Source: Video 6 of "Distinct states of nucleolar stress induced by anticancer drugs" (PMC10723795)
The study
The authors treat cultured human cells with anticancer compounds and examine the nucleolus, the nuclear compartment where ribosomes are made, using fixed-cell imaging, live imaging and photobleaching.

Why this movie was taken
It is part of the work on the physical properties of nucleoli under different inhibitors. A living human RPE1 cell (hTERT-immortalized, not cancer-derived) has one copy of its endogenous NPM1 (nucleophosmin) gene tagged with monomeric eGFP. NPM1 is a protein of the granular component of the nucleolus; the GFP shows where it is. The cell is treated with 2.5 µM CX-5461, an inhibitor of RNA polymerase I, the enzyme that transcribes ribosomal RNA genes. Left panel: GFP alone, in grey. Right panel: GFP (green) over phase contrast, same field. Spinning-disk microscope, 60x phase objective; time-lapse Z-stacks. The printed clock gives minutes after drug addition, 0 to 120 min; the frame interval is not stated. Scale bar 10 µm.

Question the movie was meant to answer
What happens, if anything, to the distribution and brightness of NPM1-GFP and to the shape of the nucleoli after the drug is added, and when?

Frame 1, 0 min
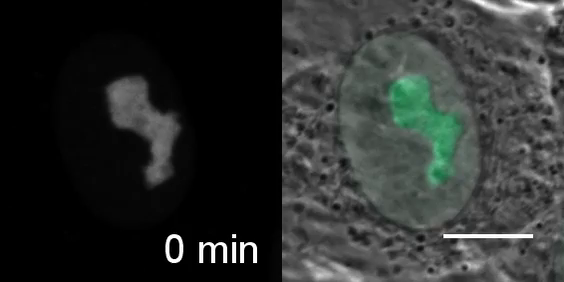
This RPE1 cell is in interphase, and its nucleolus still has the form of a working ribosome factory. In nucleoli generally, RNA polymerase I transcribes the rDNA repeats at the border of the fibrillar centres and the dense fibrillar component. The new pre-rRNA then moves outward into the granular component, where it is processed and assembled with ribosomal proteins. NPM1 pentamers help hold that outer layer together as a condensate by binding rRNA and arginine-rich proteins, while exchanging with a nucleoplasmic pool.

Here NPM1-GFP is concentrated in a single continuous, lobed body about 12 µm long, probably several nucleolar territories joined together, and only a faint pool fills the rest of the oval nucleus. The angular, necked outline is informative: a passive liquid drop would round up, so continuing rRNA output and tethering to rDNA and surrounding chromatin probably hold this shape. NPM1 is already uneven, most clearly in the end lobe, one side of which is visibly dimmer. That side may be thinner or may hold fibrillar centres, which are not resolved here.

CX-5461 should cut the supply of pre-rRNA. The experiment asks whether NPM1 then stays in the granular component or leaves for the nucleoplasm, and whether the nucleolus keeps its shape. At clock zero no drug response is visible, so this frame serves as the baseline.

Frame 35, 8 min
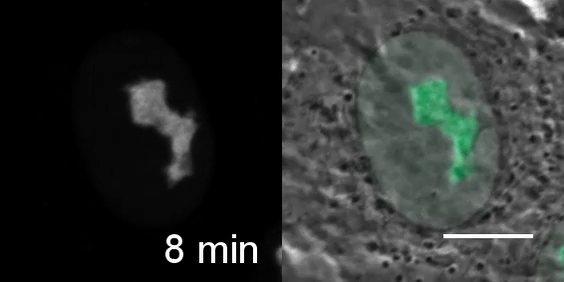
The nucleolus is contracting within minutes of CX-5461 addition while keeping most of its NPM1. Between 0 and 8 min the upper lobe gets smaller and the lower arm thins, most clearly at the neck above its end lobe, and the projected nucleolar area falls by about 15%. NPM1-GFP becomes modestly brighter and more uneven inside the body. The faint nucleoplasmic pool rises as well, by roughly a third, while the summed nucleolar signal drops only about 5%. This fits compaction together with a small loss of NPM1 to the nucleoplasm; in other cells, the Pol I inhibitor BMH-21 likewise moves some NPM1 out of the nucleolus (PMC13743745). Settling focus could also brighten both compartments, so the rise does not prove release.

The likely cause of the contraction is a falling pre-rRNA supply: if Pol I output drops while existing pre-ribosomes keep maturing and leaving, the granular component loses volume and the remaining NPM1 is concentrated. How far transcription has fallen is not measured here.

The nucleolus does not round up. By about 4 min a pointed corner projects from the upper lobe, and it persists as the margins draw in. Probably the surface is retracting between points still anchored to rDNA or perinucleolar chromatin.

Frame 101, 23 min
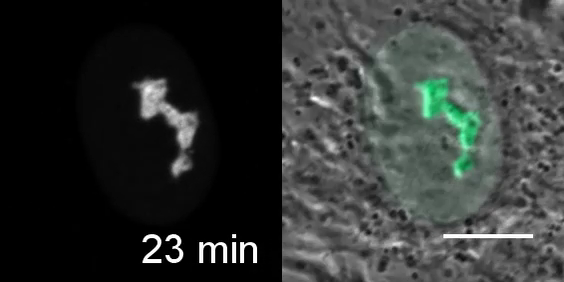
The nucleolus keeps condensing and is starting to resolve into separate territories joined by thin bridges. The upper lobe narrows steadily from 8 to 23 min, and the bridge to the middle lobe thins. The connection to the end lobe is only a faint strand by 23 min, so that lobe is nearly detached. Beside this strand, a dim pocket opens and its thin outer rim breaks away at about 19-20 min as a tiny NPM1 speck. The nucleus does not shrink in parallel, so the contraction is specific to the nucleolus.

NPM1-GFP brightens further, most clearly after about 15 min. The nucleoplasmic pool also creeps up, to about half above its starting level, though it remains far dimmer than the nucleolus. Concentration therefore continues in the granular component while a minor share of NPM1 may be moving out; nuclear thickness and focus could still contribute.

Granular material is probably being lost or drawn in fastest between rDNA clusters, where little new pre-rRNA now replenishes it. NPM1-poor pockets appear in the end and middle lobes from about 16-20 min. The pointed corner on the upper lobe persists as a thin spike, and the lobes remain angular. Anchoring to chromatin, or a stiffer granular component, could be resisting surface tension; shape alone cannot separate these.

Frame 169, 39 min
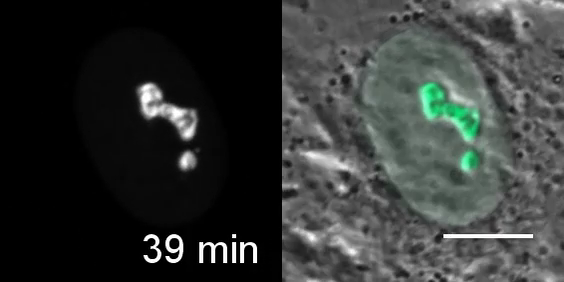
The nucleolus has now split in two, and its outline is shifting from angular to rounded. The strand to the end lobe thins until about 34 min and is no longer visible by 36 min. The freed lobe stays near its original place as a compact body about 2 µm across, consistent with its own rDNA anchor. The upper lobe's spike shortens after about 28 min and is gone by 36 min. Surface tension is probably starting to win as attachments or rRNA-driven outward flow weaken, so the resistance suggested earlier was at least partly temporary. The middle lobe remains pointed and still bridged to the upper one.

NPM1-GFP brightens further, and the brightest spots begin to saturate. The nucleoplasmic pool stops rising at about 27 min and holds level, so any early release has ended and compaction now dominates. The NPM1-poor patches seen earlier sharpen inside the lobes. They may be fibrillar components demixing from the granular component; in other cells, Pol I inhibition drives these to the surface as caps, but no marker here identifies them.

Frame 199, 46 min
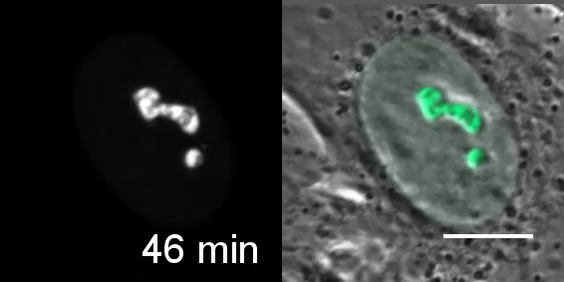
The nucleolus keeps condensing and rounding, more slowly than before. The middle lobe draws in its broad, pointed lower end and becomes a blunt, curved body, which widens the gap to the detached end lobe. That end lobe loses its taper and becomes nearly round. The thin bridge between the upper and middle lobes still holds, so the pieces are neither separating fully nor fusing. Surface tension is probably reshaping each territory while rDNA or chromatin keeps them apart.

Some of the movement belongs to the nucleus, which appears to turn slightly and carry the upper and end lobes in opposite directions; it should not be read as lobes migrating.

NPM1 stays in the granular component: the lobes remain bright with little clear further gain, and the nucleoplasm stays faint. NPM1-poor areas persist, as a hollow in the middle lobe and a dimmer side on the end lobe. An off-centre area like this could be a fibrillar component moving toward the surface, but without a marker that remains a guess.

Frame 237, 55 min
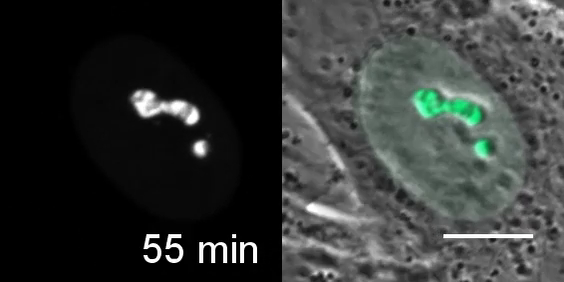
The nucleolus has passed its fastest remodelling and is now slowly compacting within separate territories. The upper lobe shortens slightly into a stubbier body, the middle lobe's free end becomes blunter, and the detached end lobe shrinks a little toward a small sphere. The bridge persists, the joined lobes keep an overall length of about 8 µm, and the gap to the end lobe barely changes, so probable rDNA or chromatin tethers still seem to prevent fusion. The nucleus continues to turn, by about 10 degrees, which accounts for most of the lobes' displacement.

NPM1 also keeps rearranging inside the lobes. From about 50 min, the hollow in the middle lobe looks more like a dim band separating a bright cap at its free end from the rest, and the end lobe keeps its dim side. NPM1-poor material is probably segregating from the granular component, though its identity is unknown.

The nucleoplasmic pool remains faint and level, so there is no sign of further NPM1 release in this interval. Cytoplasmic granules and nearby cell edges keep moving, which argues against general cellular arrest.

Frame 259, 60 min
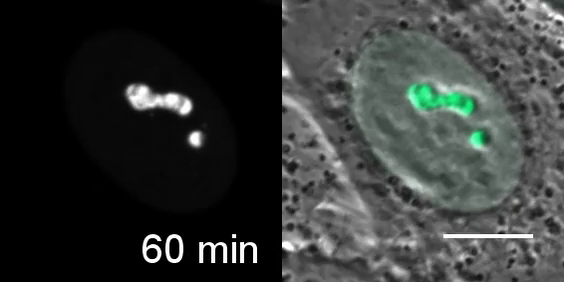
The two bridged nucleolar territories are starting to draw together. After holding at about 8 µm, their joined length falls from about 8.0 to 7.7 µm between 55 and 60 min, as the bridge becomes slightly shorter and thicker and the upper lobe's lower corner blunts. Surface tension is probably beginning to pull granular material into the connection. The end lobe stays small and round at about the same distance from the middle lobe, as expected if its own rDNA or chromatin holds it in place, or simply because no granular connection remains to pull on it. All the lobes move with the nucleus, which now mainly drifts rather than turns.

Most NPM1 remains in the lobes and the nucleoplasmic pool stays level, so an hour of treatment has not dispersed it. The middle lobe's dim band and the end lobe's dim side persist, which favours stable internal segregation over passing fluctuations. The speck shed earlier still sits beside the end lobe, and a fainter one lies beside the upper lobe; these may be remnants of retreating granular material.

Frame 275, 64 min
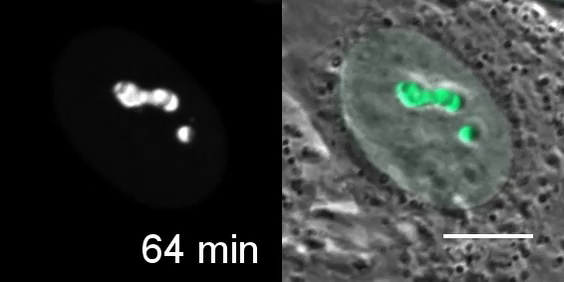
The upper and middle lobes keep drawing together slowly: their joined length falls from about 7.7 to 7.5 µm while the bridge between them stays intact and slightly thicker than before. The end lobe remains separate. All three move with the nucleus as it drifts a little over 1 µm toward the neighbouring cell edge, so they are mostly carried, not migrating within it. The slow pace suggests that a viscous granular component, or rDNA and chromatin tethers, resists fusion.

The clearest evidence is internal. NPM1 fills one side of the end lobe, giving it a half-moon form, while the other side is NPM1-poor but phase-dark. That side is therefore probably dense nucleolar material rather than a void. The middle lobe keeps its dim band, with an NPM1 crescent at its free end. This strengthens the case for demixing of the fibrillar and granular components, though phase shading could exaggerate the dark side and no marker identifies it. In this study's companion recording of UBF in an RPE1 cell at the same dose, UBF foci coalesce and sit as caps on the nucleolar surface by about 55-60 min, so the timing fits.

The nucleoplasmic NPM1 pool stays faint. The tiny speck near the end lobe also moves with the nucleus, so it is probably a real intranuclear remnant.

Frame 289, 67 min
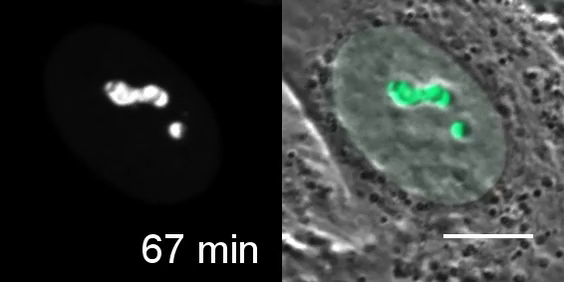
The two bridged nucleolar territories continue to merge at a steady, slow rate rather than holding still. Their joined length falls from about 7.5 to 7.3 µm between 64 and 67 min, and the waist between them thickens slightly. The end lobe keeps its distance while the nucleus carries all three about 1 µm further toward the neighbouring cell edge. Its lasting separation fits anchoring within the nucleus through rDNA or surrounding chromatin, although two unconnected bodies would not be drawn together anyway.

NPM1 keeps its internal pattern: the end lobe remains a half-moon, and the middle lobe keeps its band and crescent. The upper lobe likewise has a small NPM1-poor pocket at its outer tip, edged by a thin NPM1 rim. NPM1-poor material near the periphery in all three territories fits a nucleolus-wide segregation, although its fibrillar identity is still inferred.

The nucleoplasmic NPM1 pool stays faint. Beside the nucleus, the cell border continues to change shape, so the cell's motile machinery is probably still active while the nucleolus compacts.

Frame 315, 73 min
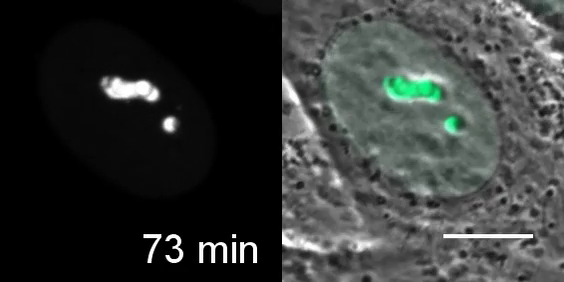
The two joined nucleolar territories are now coalescing faster. Between 67 and 73 min the waist between the upper and middle lobes fills in, most clearly from about 69-71 min, and the dumbbell becomes a stubbier rod, shortening from about 7.3 to 6.8 µm. NPM1-rich granular material is probably flowing into the neck under surface tension, so it still behaves as a very viscous fluid; saturated signal could exaggerate the filling. The bridge therefore delayed fusion rather than preventing it.

The end lobe does not join in. Its centre stays about 6 µm from that of the merging body, with a gap of about 2 µm between their edges, as the nucleus carries both along. This is expected for a territory with no granular connection and perhaps its own rDNA anchor.

Demixing survives the merging: the end lobe keeps its half-moon, the upper lobe its NPM1-poor pocket and thin rim, and the middle lobe its separate terminal crescent. The NPM1-poor material therefore probably remains immiscible with the granular component. The nucleoplasmic NPM1 pool stays faint.

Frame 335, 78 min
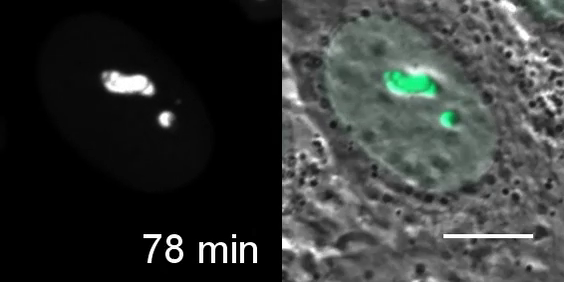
The upper and middle nucleolar territories are completing their merger. Their shared waist fills further and is almost gone by 77-78 min, while the joined body shortens from about 6.8 to 6.2 µm. The shortening is gradual rather than a sudden collapse, as expected if surface tension is pulling NPM1-rich granular material through a very viscous condensate. Continued shortening also makes saturated signal alone an unlikely explanation for the earlier neck filling.

The granular components unite, but the NPM1-poor regions at the two ends do not mix in. The upper lobe's pocket and the small crescent-edged compartment at the opposite tip both persist, so the merged body probably has a shared granular core with segregated, possibly fibrillar, material at its poles. The end lobe keeps its half-moon and stays about 2 µm, edge to edge, from the nearest tip as the nucleus drifts, consistent with separate anchoring or simple lack of contact.

The nucleoplasmic NPM1 pool stays faint and almost level, so merging itself releases little or no NPM1. Cytoplasmic granules outside the nucleus remain mobile.

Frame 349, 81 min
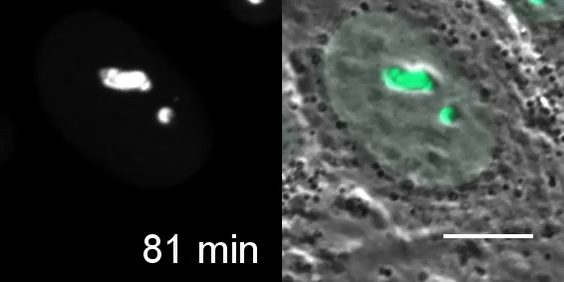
The merged nucleolar body keeps shortening at the same pace: its length falls from about 6.2 to 5.9 µm, its waist is essentially gone, and the crescent-edged tip protrudes a little less. Surface tension is probably now rounding one fused granular core rather than joining two. The body nevertheless remains a rod rather than a sphere, so high viscosity, the segregated material at its poles, or chromatin anchoring may be slowing the rounding.

The NPM1-poor pocket at one end and the small compartment at the other persist, as does the detached lobe's half-moon. The detached lobe's centre stays about 6 µm from that of the merged body, but the gap between them widens slightly as the tip draws in. The nucleoplasmic NPM1 pool stays faint.

Near the lower pole of the nucleus, a phase-bright ridge with a dark border forms and shifts toward it between 79 and 81 min, probably a ruffle or overlapping cell margin. A neighbouring nucleus also brings a bright NPM1 body into view, but too little is visible to judge its drug response. Cell movement thus continues while the nucleolus compacts.

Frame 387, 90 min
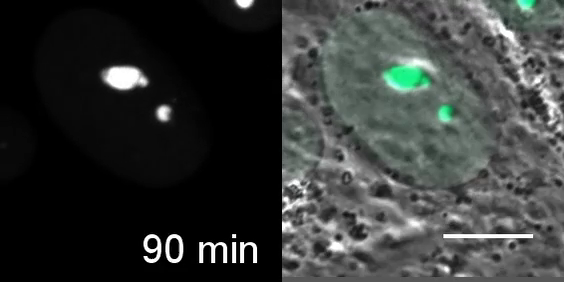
The merged nucleolar body continues to round. Between 81 and 90 min, its NPM1-rich core changes from a rod into a thicker oval, and the whole body shortens from about 5.9 to 5.2 µm, somewhat more slowly toward the end. The change is gradual, as expected when surface tension works against a very viscous granular component.

The two poles do not round up with it. The large NPM1-poor pocket at one end dwindles to a thin, dim fringe, and the compartment at the other becomes a small knob standing off the core. NPM1-rich material is probably drawing inward and leaving immiscible, possibly fibrillar, material as caps on the surface. This resembles the nucleolar caps known from other Pol I inhibition, but a marker would be needed to confirm it, and saturation hides detail within the core.

The detached lobe keeps its NPM1-poor notch. Its centre stays about 6 µm from the core's, but the gap between them widens from about 2.5 to 2.8 µm as the core's tip retracts. The nucleoplasmic pool remains faint. Outside, the ridge breaks up and a neighbouring nucleus moves closer, so cell movement continues.

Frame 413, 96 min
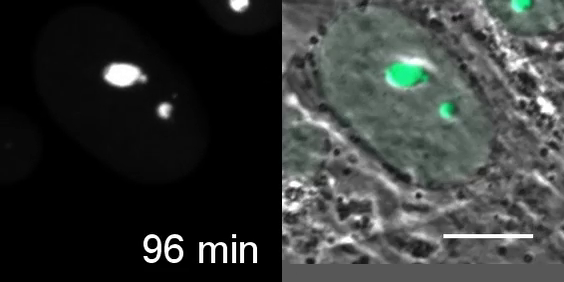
The merged nucleolar body keeps rounding, slowly and without a new step. Its NPM1-rich core becomes a smoother oval, and the whole body shortens from about 5.1 to 4.8 µm. The dim fringe at one pole is now almost gone, and the knob at the other is smaller and fainter. NPM1-rich material is probably still withdrawing from the poles into the core. The cap-like material could remain there with too little NPM1 to be seen, so fading of the fringe does not show that the caps have dissolved.

The detached lobe keeps its notch and its spacing from the core, although with the two granular components unconnected, surface tension would not draw them together anyway; anchoring is therefore not proven by this. The nucleoplasmic NPM1 pool stays faint.

Outside the nucleus, a phase-bright line sharpens along its flank after about 94 min, bordering a granule-poor strip. This is probably a neighbouring cell's thin margin pressing or overlapping, so motility continues during nucleolar compaction.

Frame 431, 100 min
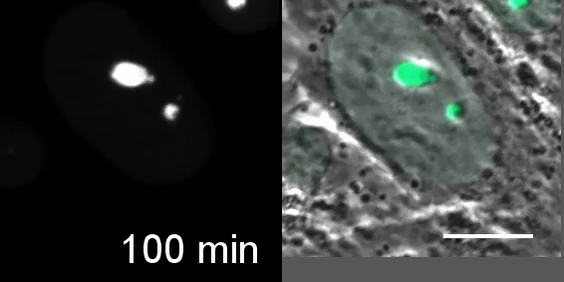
The merged nucleolar body is close to a plateau: over these 4 min it stays about 4.8 µm long, and its NPM1-rich core remains a smooth oval. Further rounding, if any, is too slow to measure here. The knob at one pole persists on a narrow attachment and is dim in NPM1 but dark in phase. That pole therefore probably still carries dense, immiscible material, which supports the last note's caution that loss of NPM1 signal need not mean a cap has dissolved.

The detached lobe keeps its NPM1-poor, phase-dark notch and its spacing from the core while the nucleus drifts nearly 1 µm away from the cell margin beside it. The nucleoplasmic NPM1 pool stays faint.

The larger change is outside the nucleus. The phase-bright margin along its flank thickens, and a second bright edge becomes more continuous beyond its lower pole, while granules between them regroup. Probably a ruffling or overlapping cell edge is thickening there; whether it pushes the nucleus is uncertain.

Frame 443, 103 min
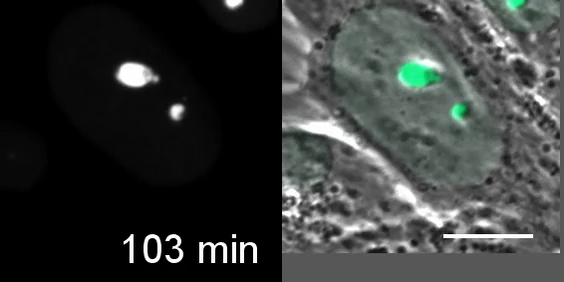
The nucleolus stays on its plateau. The merged body remains about 4.8 µm long with a smooth oval NPM1-rich core, and its pole still carries the narrow-necked knob, dim in NPM1 but dark in phase. The detached lobe keeps its half-moon and its spacing while the nucleus carries both lobes about 0.6 µm further from the cell border along its flank. With no renewed rounding, the core has probably come close to its relaxed shape. The persistent knob and notch fit segregated material that neither remixes with the granular component nor detaches. The nucleoplasmic NPM1 pool stays faint.

The cell border is what changes. By 101 min the phase-bright margin thickens into a bead near the lower pole, then by 102-103 min it extends past the nucleus and meets the other bright edge, whose earlier course beneath the nucleus breaks up. This is probably one contact or ruffling margin being reorganised between overlapping cells. The nucleus moves away from it as it thickens, consistent with pushing, but whole-cell movement would look the same.

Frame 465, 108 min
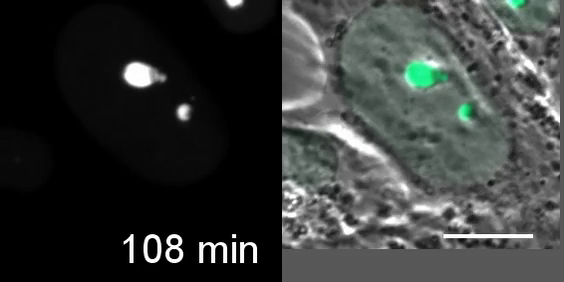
The merged nucleolar body is still relaxing slightly, so "plateau" holds for its overall length, about 4.7 µm, but not quite for its core. The NPM1-rich core goes from an oval toward a rounder form as its end beside the knob draws in, leaving a clearer dim collar and neck. Surface tension is probably still pulling granular material off this pole and exposing immiscible, cap-like material, although saturation makes the core's edge approximate. The detached lobe keeps its half-moon, notch and spacing, and the nucleoplasmic NPM1 pool stays faint.

The cell border beside the nucleus comes apart. From about 105 min its bead near the lower pole fades into folds, leaving a shorter bright segment higher up, as expected of a retracting ruffle or loosening overlap. The nucleus still drifts about 0.7 µm the same way, which weakens the idea that this ridge was pushing it. A smooth, rounded cell edge, perhaps a bleb or a rounding neighbour, advances toward its upper flank.

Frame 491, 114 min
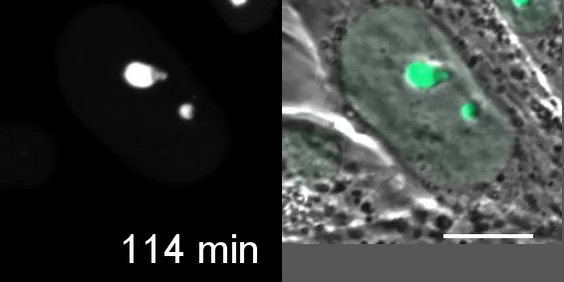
The nucleolus makes no clear further step. The merged body stays about 4.7-4.8 µm long with the same rounded NPM1-rich core, dim collar and knob, so any remaining relaxation is too slow to measure over these 6 min. The detached lobe keeps its half-moon and notch. It shifts about 0.3 µm away from the core as the adjacent end of the nucleus extends slightly, suggesting that it follows the nuclear interior rather than being drawn toward the core. The nucleoplasmic NPM1 pool stays faint and level, so there is no visible release at this stage.

The surrounding cells remain active. The smooth edge near the nucleus's upper flank develops folds by about 110 min, then loses its rounded outline, so a thin lamella or ruffle now fits better than the bleb or rounding neighbour suggested earlier. By 114 min its margin joins the flank ridge in one continuous arc, probably a reorganised overlap between cells. Dark granules enter the formerly granule-poor wedge from about 111 min, as expected if cytoplasm fills in behind the changing margin.

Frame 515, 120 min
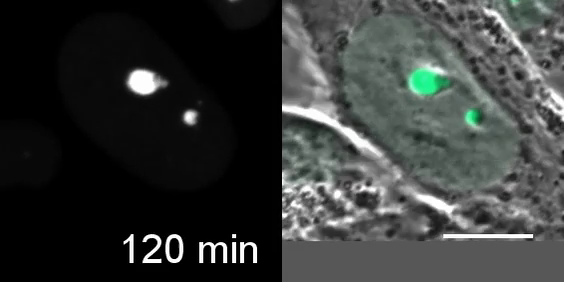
The nucleolus ends the two hours nearly at rest: the merged body shortens only slightly, from about 4.7 to 4.5 µm, with a rounded NPM1-rich core and dim, tapering knob, while the detached lobe keeps its notch and lies about 3.7 µm away, edge to edge. Both follow the nucleus as it drifts slightly less than 1 µm.

The response in this cell was therefore contraction within minutes, separation by about 36 min, then slow fusion and rounding from about 55 min, mostly finished by 100 min. NPM1 concentrated in the nucleolus. The nucleoplasmic pool rose by about half in the first 25-30 min but stayed faint and then almost level, so most NPM1 was retained; saturation hides later brightness changes in the main body. Falling pre-rRNA supply probably caused the contraction, and surface tension the rounding, with possibly fibrillar material left at the poles. However, CX-5461 has other reported targets, including topoisomerase II (PMC11275095), and neither transcription nor an untreated cell is shown.

The cell border remains active: the gap in the ridge near the lower pole narrows, probably as overlapping cell margins realign, and granules move farther into the wedge beside it.

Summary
In a working nucleolus, pre-rRNA made by RNA polymerase I feeds the granular component, where NPM1 helps hold maturing pre-ribosomes in a condensate. At 0 min this nucleolus is one lobed, angular body about 12 µm long. It contracts within 8 min of CX-5461 addition, probably because the supply of new pre-rRNA falls while older particles leave. NPM1-GFP becomes brighter, the faint nucleoplasmic pool rises by about half over 25-30 min, and bridges between territories thin until one lobe separates by about 36 min. Angular outlines then soften as surface tension probably overcomes weakening attachments or outward rRNA flow. NPM1-poor pockets open inside the lobes from about 16-20 min and sharpen into bands, crescents and a half-moon by 46-64 min, suggesting internal demixing. The two bridged territories hold a length of about 8 µm until about 55 min, then coalesce, fastest from about 67 to 83 min. They become an oval by 90 min and are nearly relaxed by 100 min. At 120 min a rounded core with a dim knob and a separate, notched lobe remain. The nucleus stays large and the cell's edges keep moving, so the response is mainly nucleolar.

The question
Most NPM1-GFP stays in the nucleolus and becomes concentrated there. The nucleoplasmic pool is not unchanged: it rises by about a third by 8 min and about half by 27 min, then stays nearly level and far dimmer than the nucleolus. This may be a small early release, although settling focus or nuclear thickness could add to it. Shape and brightness begin changing by 8 min. Brightening is clearest from about 15 to 39 min, separation is complete by 36 min, and coalescence runs from about 55 to 100 min. The 0, 55, 73, 100 and 120 min frames show the sequence from irregular body to compact remnants.

The movie answers clearly for shape and location in this cell, but only partly for brightness: the main body saturates, and compaction or thickening in depth can brighten NPM1 without adding any. The detached lobe, which saturates least, shows little change in mean brightness after about 50 min. Without an untreated cell or a transcription readout, the movie cannot prove the cause. In HeLa cells, CX-5461 makes nucleoli compact and round within 15-20 min while untreated ones keep their shape for an hour (PMC9385865), which supports a drug effect.

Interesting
1. NPM1-poor material, phase-dark at the knob and the detached lobe's notch, persists at the nucleolar surface. In the study's companion recording of UBF at the same dose, UBF foci merge into surface caps by about 55-60 min, so fibrillar caps are plausible; but the end lobe already had a dim side at 0 min. I am moderately confident of segregation, less so of identity. Live fibrillarin and UBF markers alongside NPM1 would test this.

2. Connected territories first thin their bridge, then take about 45 min to merge and round, whereas the detached lobe stays separate, its centre about 6 µm from theirs until about 100 min. The gap between their edges widens to nearly 4 µm, mostly because the merging body draws in its tip. A very viscous granular component plus rDNA anchoring could explain this, but lack of contact alone could keep the lobe apart. I am confident of the sequence, unsure of the mechanism. Photobleaching at several times would measure NPM1 mobility, fusion kinetics would report on viscosity, and labelled rDNA would test anchoring.

3. A tiny NPM1 speck separates beside the neck of the end lobe at about 19-20 min, some 15 min before that neck breaks, and stays with the lobe through 120 min. It could be a scrap of the retreating granular margin or a small rDNA-associated body. I am fairly sure it is intranuclear, but its identity is a guess. Unsaturated high-resolution stacks with rDNA FISH could distinguish these.

